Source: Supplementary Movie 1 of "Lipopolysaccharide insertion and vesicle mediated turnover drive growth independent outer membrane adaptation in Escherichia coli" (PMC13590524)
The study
The authors label LPS, the main glycolipid of the outer leaflet of the outer membrane, with clickable Kdo sugars and use super-resolution microscopy and biochemistry to ask where new LPS goes in and what happens to older LPS.

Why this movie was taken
It follows LPS that was already in the envelope before imaging ("background" LPS). Live E. coli BW25113 cells were pre-labelled with Kdo-azide, and the LPS was tagged with the dye AF488 by copper-free click chemistry. Cells were mounted on M9 medium/agarose pads at 37 °C and imaged by time-lapse 3D-SIM². Signal is AF488-labelled background LPS, shown in a black-red-yellow colour scale (brighter presumably means more signal). Single panel: according to the supplement, the optical section through the lower outer membrane; companion movies show the mid-cell and upper sections. The experiment is stated to last 30 min; printed clock runs from 0 to 28 min in the usable frames. The white scale bar has no printed length.

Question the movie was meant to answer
How is pre-labelled LPS distributed over the cell surface, and does that distribution change over time?

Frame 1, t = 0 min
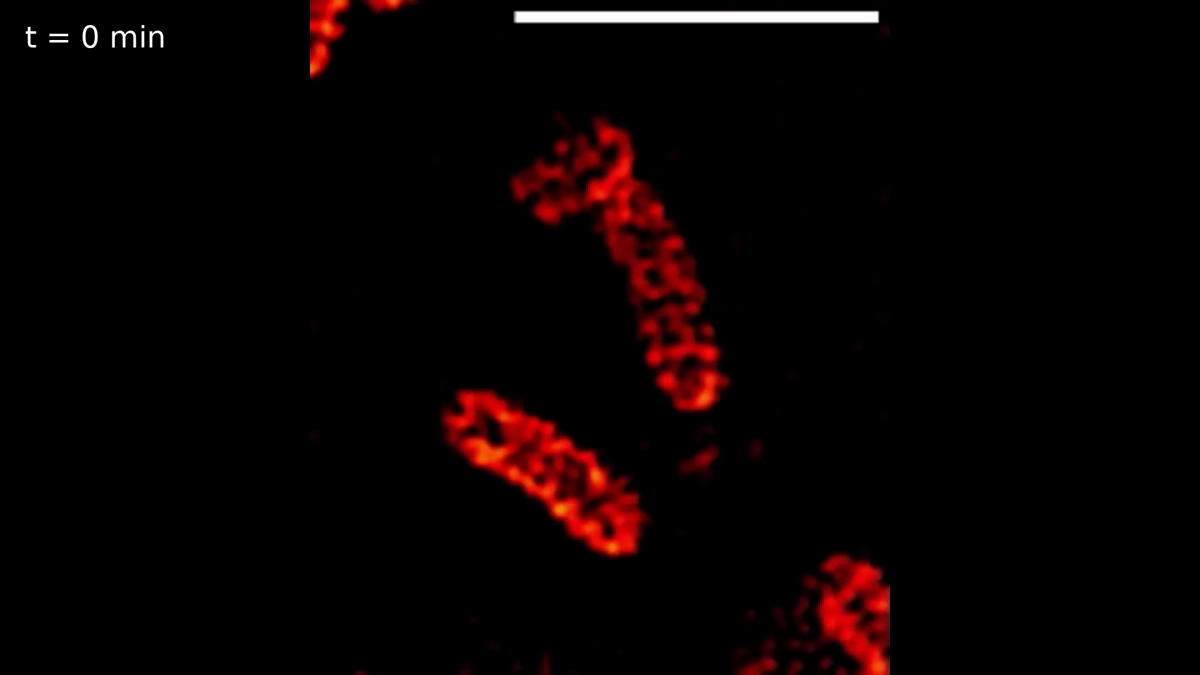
The outer membrane of these rod-shaped E. coli carries LPS in its outer leaflet, where neighbouring molecules, bridged by divalent cations, pack into a barrier around β-barrel proteins. The cell builds LPS at the inner membrane, MsbA flips it, and the Lpt protein bridge carries it to LptD/E, which inserts it into the surface. Kdo-azide enters the sugar core of LPS during synthesis, so AF488 marks molecules already at the surface when the dye was added. If later LPS goes unlabelled, growth should add dark membrane, and the old signal will show whether existing LPS stays put, spreads or is displaced toward the poles.

At the start, labelled LPS covers the cells from pole to pole as an uneven mesh of bright patches and strands around dim gaps. No pole or mid-cell band is consistently depleted, so old material is not yet confined to one region. The gaps may be protein-rich or recently inserted, unlabelled membrane, though SIM reconstruction can sharpen such texture. The isolated cell is brighter than the touching pair, perhaps from greater Kdo-azide uptake or a different height in the section; its bright flanks probably include membrane curving upward through the focal plane. One frame cannot show whether the patches are stable.

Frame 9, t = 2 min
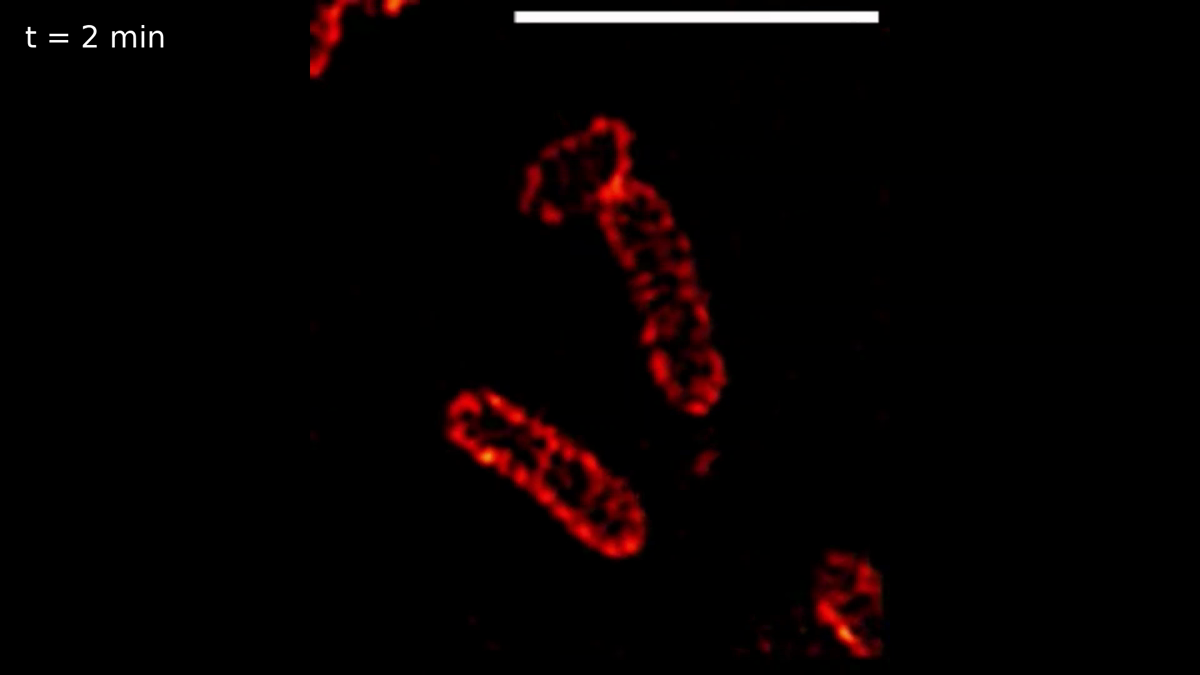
The labelled LPS probably stays spread around the whole envelope, and the change from a filled mesh to a bright outline is more likely a shift of the optical section toward mid-cell than LPS migrating to the cell sides. The isolated cell and the touching pair both lose interior signal within one two-minute step while flanks and poles stay labelled, as expected when the section cuts the side walls rather than skimming the lower surface. The mid-cell and upper sections of the same cells also dim, by roughly a quarter to a third, so bleaching or weaker illumination probably adds to the loss. Growth would dilute old LPS only slightly in this time: the isolated cell lengthens by about 2%, and no new dark zone opens.

Both poles remain labelled, and a strong patch on one flank of the isolated cell, near a pole, appears in both frames. Although fainter, the interior mesh of both longer cells also keeps part of its pattern, more than chance would give, so at least some LPS-rich patches and gaps outlast the step. That fits the slow, confined LPS movement reported in other E. coli work (PMC13043748). The outlines support the earlier reading that the bright flanks are membrane curving through the focal plane.

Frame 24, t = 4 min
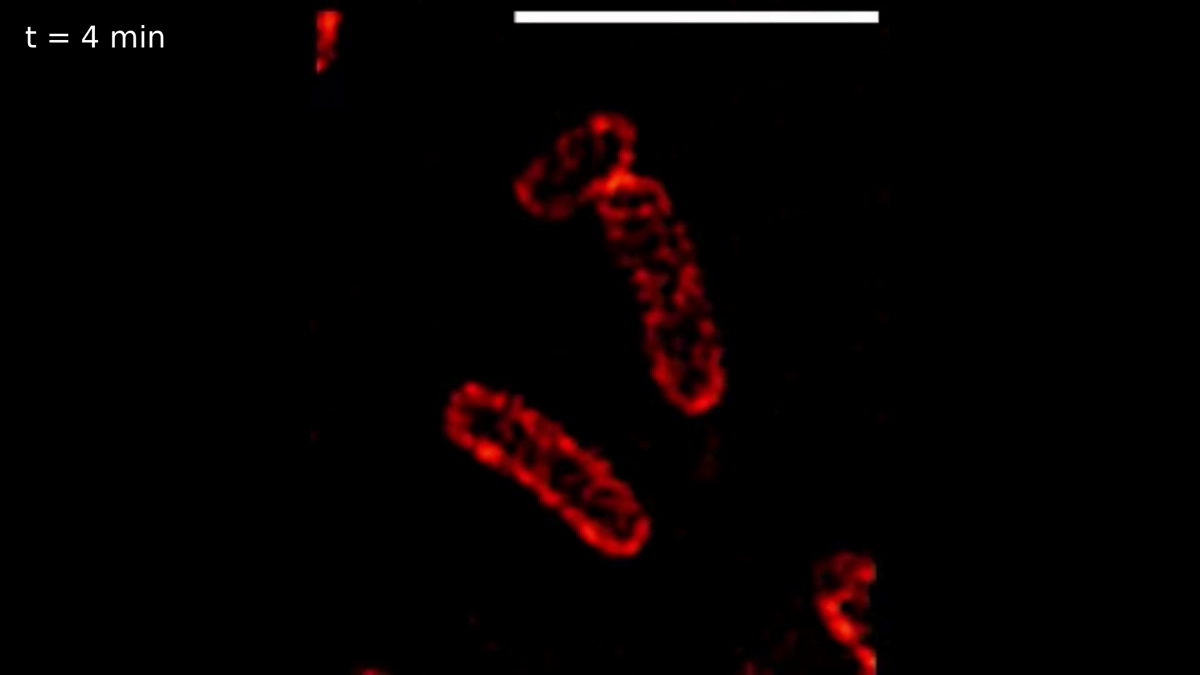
The old LPS still covers the whole envelope, with no sign that growth has displaced it or opened an unlabelled zone. The printed clock lags here: the companion sections date this picture to 6 min, four minutes after the last note. Both poles and the side walls of the isolated cell and of the longer touching cell remain labelled, and the isolated cell lengthens by only about 2%. The strong patch on the isolated cell's flank keeps its place near the same pole, though dimmer, which fits slow lateral movement of tightly packed LPS. Much of the finer mesh in both longer cells also recurs in place, so the patches and gaps are not freely reshuffling. The strands that do change cannot be separated from small shifts in section height.

The shorter touching cell now shows a closed outline at its free pole, where the signal was broken before. A changed section probably explains this better than LPS filling the pole within a few minutes. All cells brighten and then dim together during the interval, so bleaching alone cannot explain the intensity changes. The bright contact between the paired cells persists, probably because two labelled outer membranes lie too close to resolve and their signals add.

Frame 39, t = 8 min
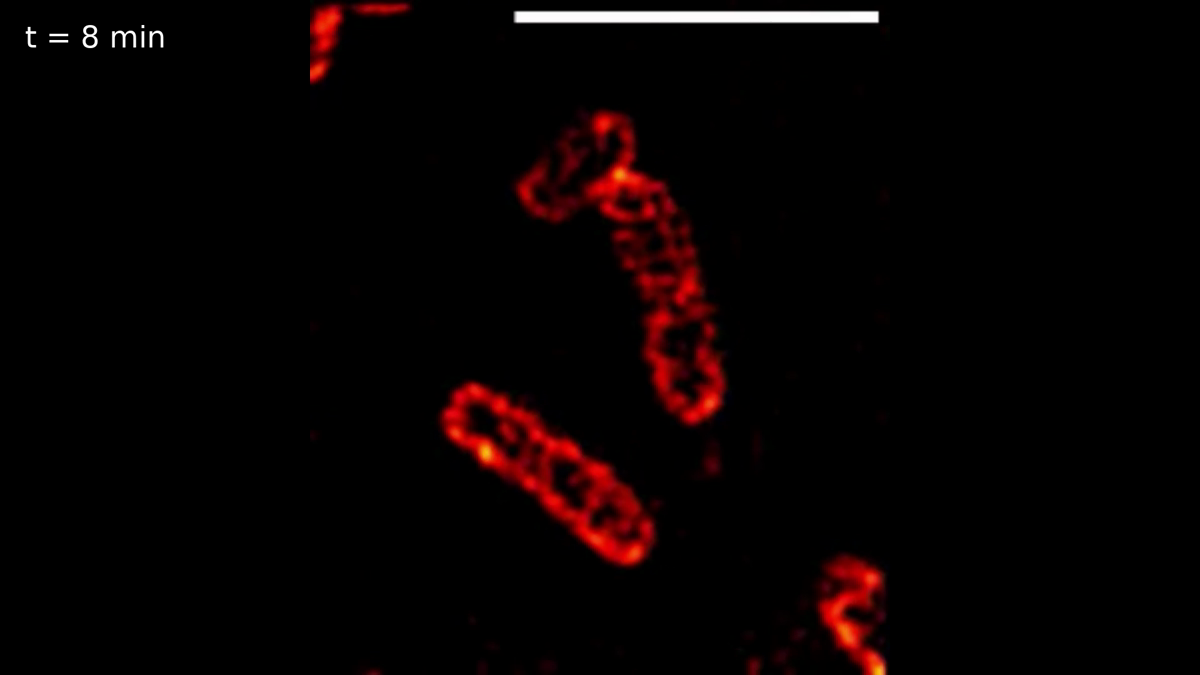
The cells are now probably growing, and the old LPS is being carried along on the lengthening envelope without being swept to the poles. The isolated cell and the longer touching cell each extend by roughly 3–4% in four minutes, a plausible pace for *E. coli* on minimal medium at 37 °C. The isolated cell's outline lengthens by a similar amount in the mid-cell section, so a shift in section height is unlikely to explain it.

Neither lengthening cell opens a dark band. New LPS is therefore probably entering at many small sites along the body, or is still too sparse to show. In other *E. coli* work, new LPS goes in throughout the cylinder but not at the old poles (PMC11898776). The strong flank patch stays close to its pole, consistent with slow LPS mixing there and with that polar inertness.

All cells brighten together, which labelled old LPS cannot do by synthesis, so focus, section height or reconstruction is the likelier cause. Strands cross the middle of both longer cells, but no convincing constriction indicates division.

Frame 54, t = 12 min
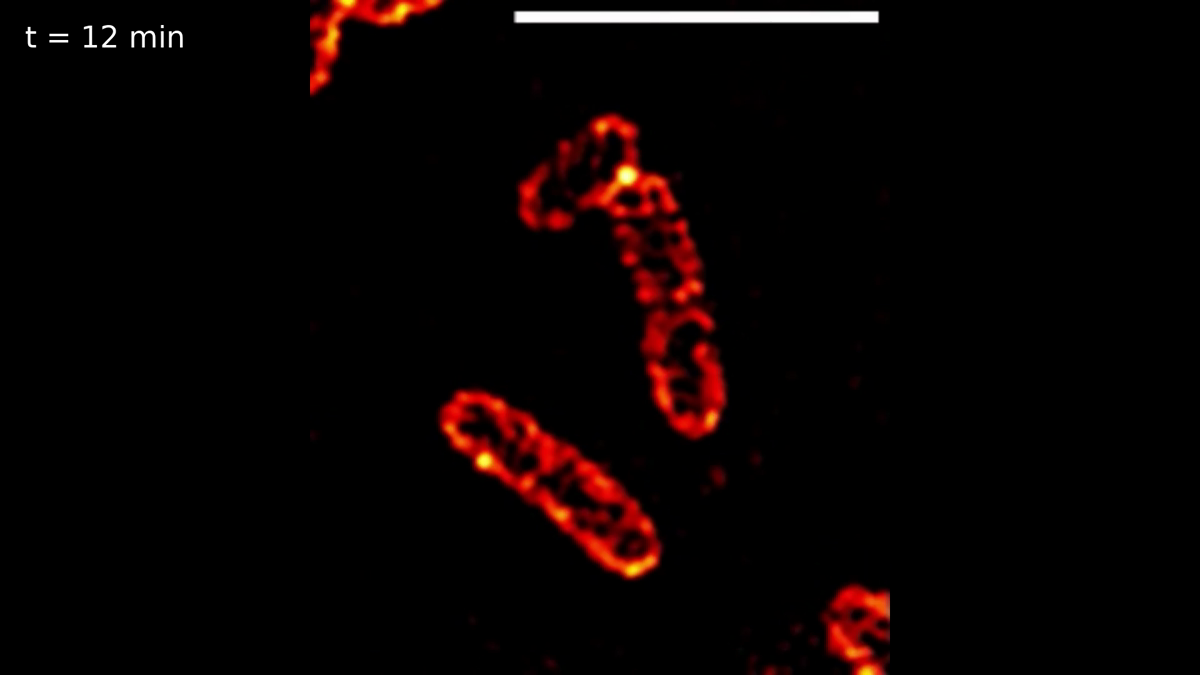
The isolated cell is probably still growing, and its old LPS stays anchored near the pole while the body lengthens. Over these four minutes it extends by roughly another 5%. Its strong flank patch keeps nearly the same distance from the nearer pole, so most of the added length seems to lie between the patch and the far pole. That fits insertion along the cell body with little polar growth, although the change is small enough for focus to contribute. The far pole also keeps its bright cap, and no broad dark band opens.

The longer touching cell also keeps growing, by roughly 5–7%, as its free pole advances away from the contact. Near its middle, a labelled strand arches across and one flank is interrupted, so the half toward the free pole looks like a closed, rounded compartment. An early division site could do this, but the cell may simply be tilted: a section skimming the surface of one half and cutting through the other would give the mesh and outline seen here.

The contact spot brightens along with all the cells, so overlapping membranes and focus explain it better than LPS gathering there.

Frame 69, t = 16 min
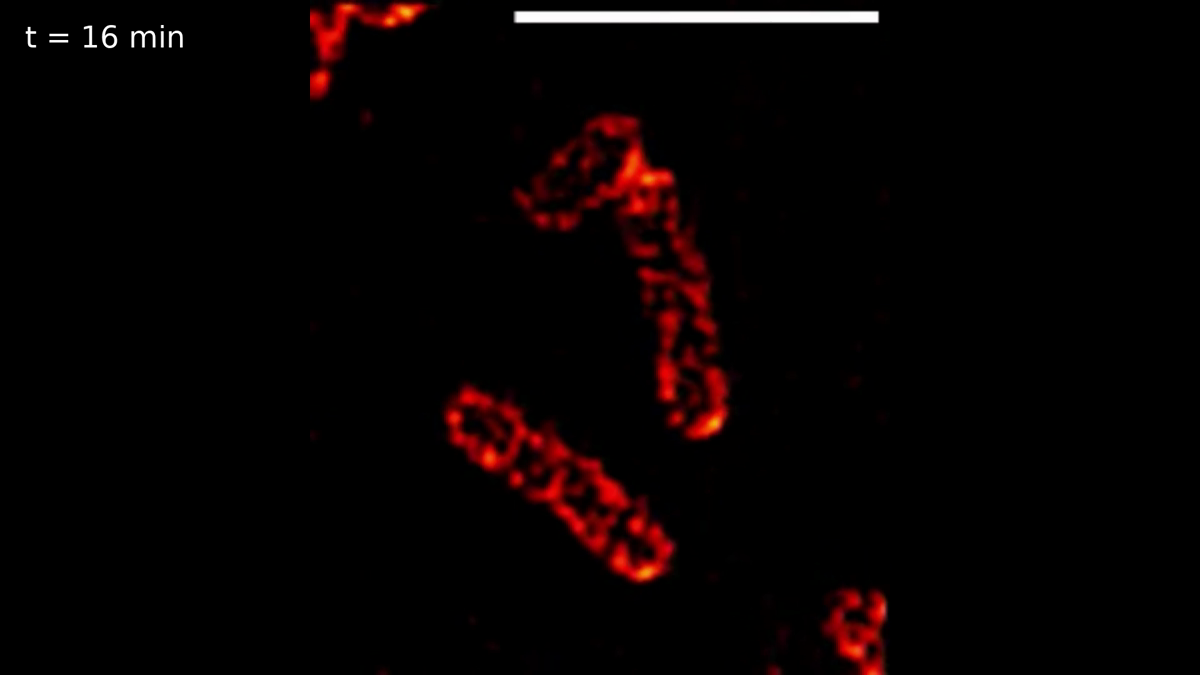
The old LPS stays fixed to its patches of envelope even as the lower-surface signal fades. The isolated cell keeps its flank patch at about the same distance from the nearer pole and a bright cap at the far pole. The longer touching cell also keeps a strong patch at its free pole. This fits tightly packed LPS that mixes slowly, most clearly at or near poles.

All cells first brighten and then dim sharply in the last two minutes, the isolated cell by more than a third, and their mesh breaks into smaller islands. Growth cannot dilute LPS that fast: the isolated cell lengthens by only about 3%, near the measurement limit, and the longer touching cell barely changes. The mid-cell and upper sections of the same cells hardly dim in that step, so bleaching is unlikely too, and a height or focus change at the lower surface fits best. Weak signal makes SIM texture patchier, so the new gaps are not evidence of fresh LPS insertion.

The arch in the longer touching cell is no longer clear, but the signal is too weak to count that against a division site. The mid-cell section shows a flank broken near the same place, with a short labelled strand turning inward. The contact spot has spread into a weaker band, probably because the overlapping membranes are now cut differently.

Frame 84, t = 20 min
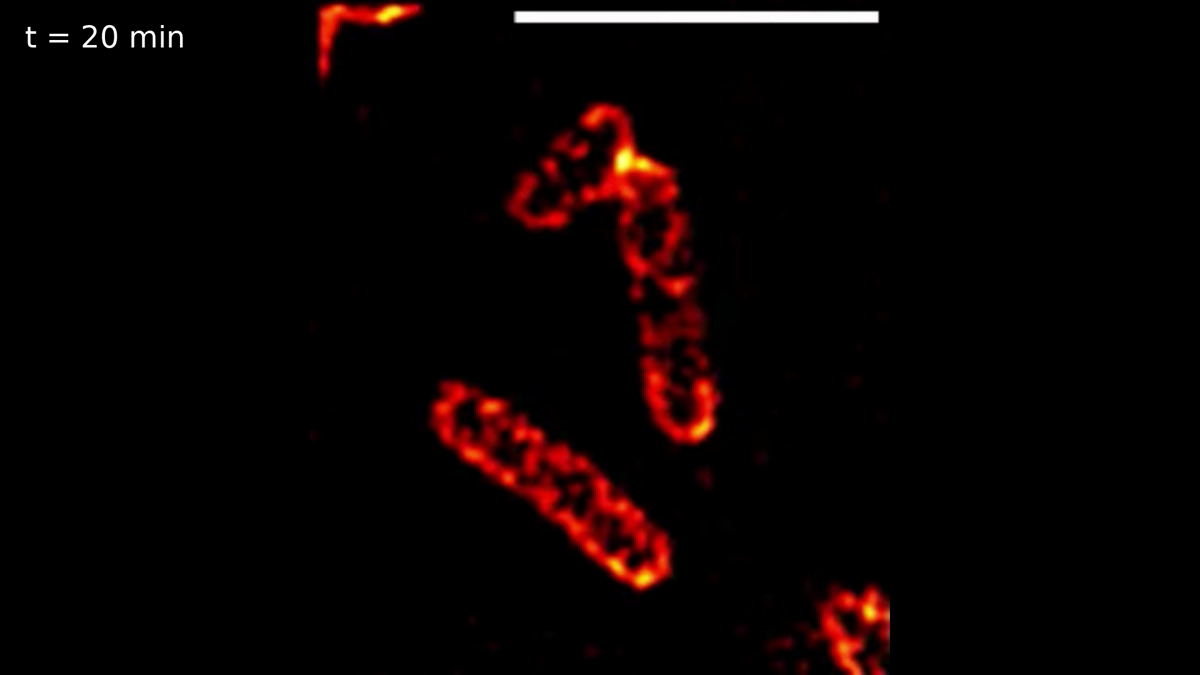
The old LPS remains held near the poles while the cell bodies keep growing. The isolated cell gains roughly 7–8% in length and the longer touching cell about 5%. The bright patch beside the longer cell's free pole and the isolated cell's far-pole cap persist, as expected if polar LPS mixes little. The isolated cell's flank patch no longer stands out from its neighbours, so it gives no firm position here.

In the longer touching cell, two brighter, outlined halves now flank a dim zone close to mid-cell, mostly developing in the last two minutes. Unlabelled LPS entering at a division site could produce this, and other *E. coli* work finds new LPS there as well as along the cylinder (PMC11898776). A tilted or shifted section could deepen the dim zone. However, the mid-cell and upper sections of this cell also show one flank broken near its middle, so an early division site is now the likelier reading.

All cells brighten and the islands rejoin, so the earlier dimming was mainly focus or reconstruction rather than bleaching. The contact is now one of the brightest spots, probably where overlapping membranes add their signals.

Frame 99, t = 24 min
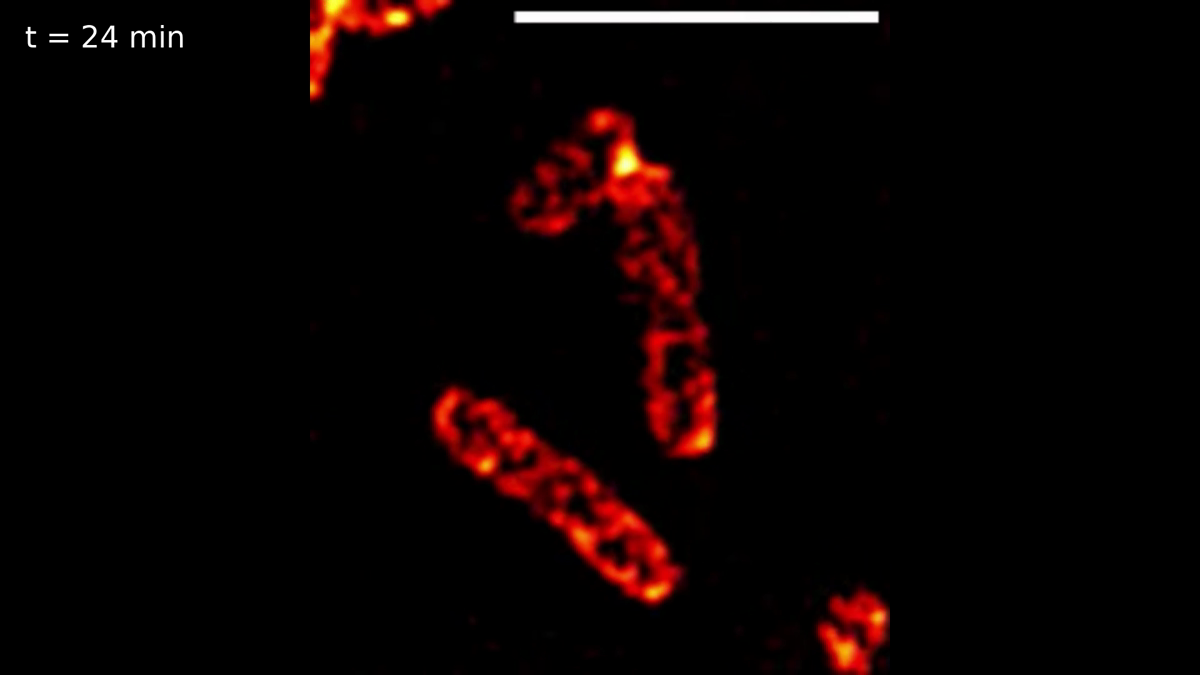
The longer touching cell is probably preparing to divide, while its old LPS remains held at the free pole. A dim zone near mid-cell has lasted since the previous note; it now looks narrower, and a labelled strand crosses the cell beside it, closing off the half toward the free pole. In the mid-cell section of the same cell, both flanks are thinned or broken at this level and their ends sit inward, which tilt alone would not explain. In other *E. coli* work, new LPS enters the developing septum (PMC11898776), so unlabelled LPS there would dilute old signal. The cell has not separated. The isolated cell has a fainter waist near its middle, and its mid-cell section shows a break in one flank there, so it may be at an earlier stage.

Both cells lengthen by roughly 3–4%, yet the free-pole patch and the isolated cell's far-pole cap persist, so growth is probably adding envelope mainly along the bodies. The shorter touching cell dims slightly and blurs while a neighbour at the field edge brightens. Bleaching alone cannot explain opposite changes, so local section height or cell movement probably contributes.

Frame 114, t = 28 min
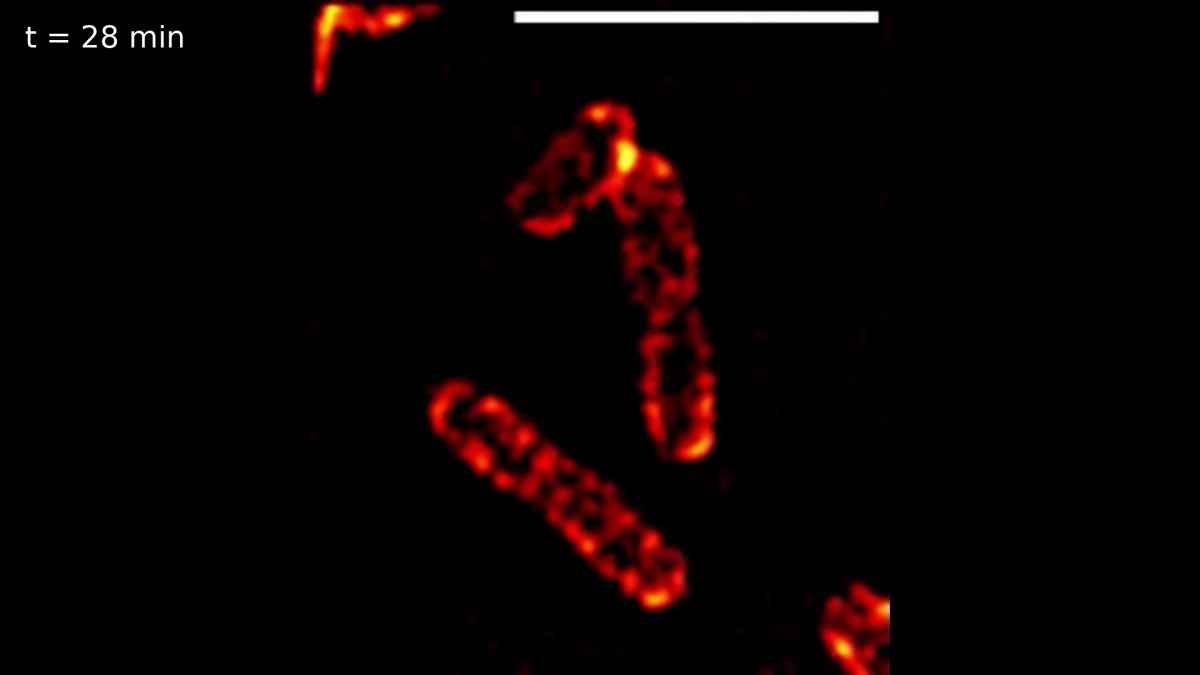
The longer touching cell is very probably dividing, and old LPS lies in the envelope on both sides of the closing site. Its waist near mid-cell persists in this last picture, with both halves wider than the waist and the half toward the free pole tapering into it. The dim gap here partly fills and then reopens, so it is a poor measure of progress on its own. The mid-cell section of the same cell is clearer: in its last two pictures a labelled strand crosses from flank to flank, as a septum or new pole would. Old LPS is thus probably drawn into the new poles along with any unlabelled LPS inserted there. The halves have not moved apart. The isolated cell's waist is no clearer in this section.

Growth continues, with the isolated cell lengthening by roughly 5% and the longer touching cell by about 4%. The free-pole patch and far-pole cap keep their places, which again fits slow LPS mixing at the poles. A dim flank patch also holds steady over this interval, but lies about a quarter farther from its pole than the early one, so it may be a different patch or may have been carried outward by growth. Summed over the movie, the isolated cell gains about a third in length, yet its old LPS still reaches from pole to pole. Scattered insertion would dilute it this way, though new LPS itself is invisible here. The shorter touching cell's emptier interior is probably a changed section.

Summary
*E. coli* LPS is made at the inner membrane, carried outward by the Lpt bridge and inserted into the outer leaflet, where cation-bridged packing slows its movement. AF488 marks LPS already at the surface when the cells were labelled. Times here are picture times; the printed clock lags them by up to 2 min, so the movie spans 30 min. At 0 min this old LPS forms an uneven mesh from pole to pole. At 2 min it appears more as an outline, probably because the section now cuts the side walls. By 30 min the isolated cell and the longer touching cell have each lengthened by about a third. Old LPS still spans both cells, so growth neither sweeps it all to the poles nor opens a broad, lasting dark zone. Patches at two poles persist. The longer touching cell shows a strand and broken flank near mid-cell at 14 min, a dim zone at 22 min and a waist at 26–30 min; its mid-cell section shows a labelled strand crossing it by 28 min, so it is very probably dividing. Shared brightness swings are mostly focus or reconstruction: the dip at 18 min is nearly absent from the other two sections.

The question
Largely answered for 30 min. Pre-labelled LPS covers the whole visible envelope as an uneven mesh, and this broad distribution holds despite growth (compare 0, 6, 14, 22 and 30 min). The mesh is partly stable too: its interior pattern in both longer cells matches from one picture to the next far better than chance, and weakly but still above chance on average after many minutes. That fits work finding LPS immobile and diluted by widespread insertion, with only slow build-up at the oldest poles over generations (PMC11912417). A near-pole flank patch on the isolated cell held its distance from the pole to about 20 min; later it is uncertain. Strand-by-strand changes remain unsettled, because section height and brightness fluctuate. New LPS is invisible here, and only two well-seen cells grew, for less than one doubling.

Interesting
1. The isolated cell's far-pole cap becomes brighter relative to its body, from roughly 0.8–0.9 to 1.1–1.3 times the body signal, with a similar rise in all three sections; its other pole does not. An inert old pole that keeps its LPS while growth dilutes the body would do this without any migration. A brightened side of the longer cell's free pole also persists. Trend in one cell: fairly sure; cause: unsure. Test: follow cells of known pole age, and photobleach half a pole.

2. LPS signal surrounds small dim gaps in every cell, and the mesh pattern partly recurs between pictures, so it is not only SIM noise. The gaps may be rich in outer-membrane proteins: other super-resolution work finds separate LPS-rich and OmpA-rich regions about 0.2–0.3 µm across (PMC13043748). Recurrence: fairly sure; identity: low. Test: co-label a porin or BamA in the same live cells.

3. The longer touching cell builds a division site, yet labelled strands cross it, so old LPS is probably drawn into the new poles and mixed with unlabelled LPS inserted there. Division: fairly sure; LPS mixing: low. Test: add an FtsZ marker and a second-colour pulse for new LPS, and follow cells through separation.

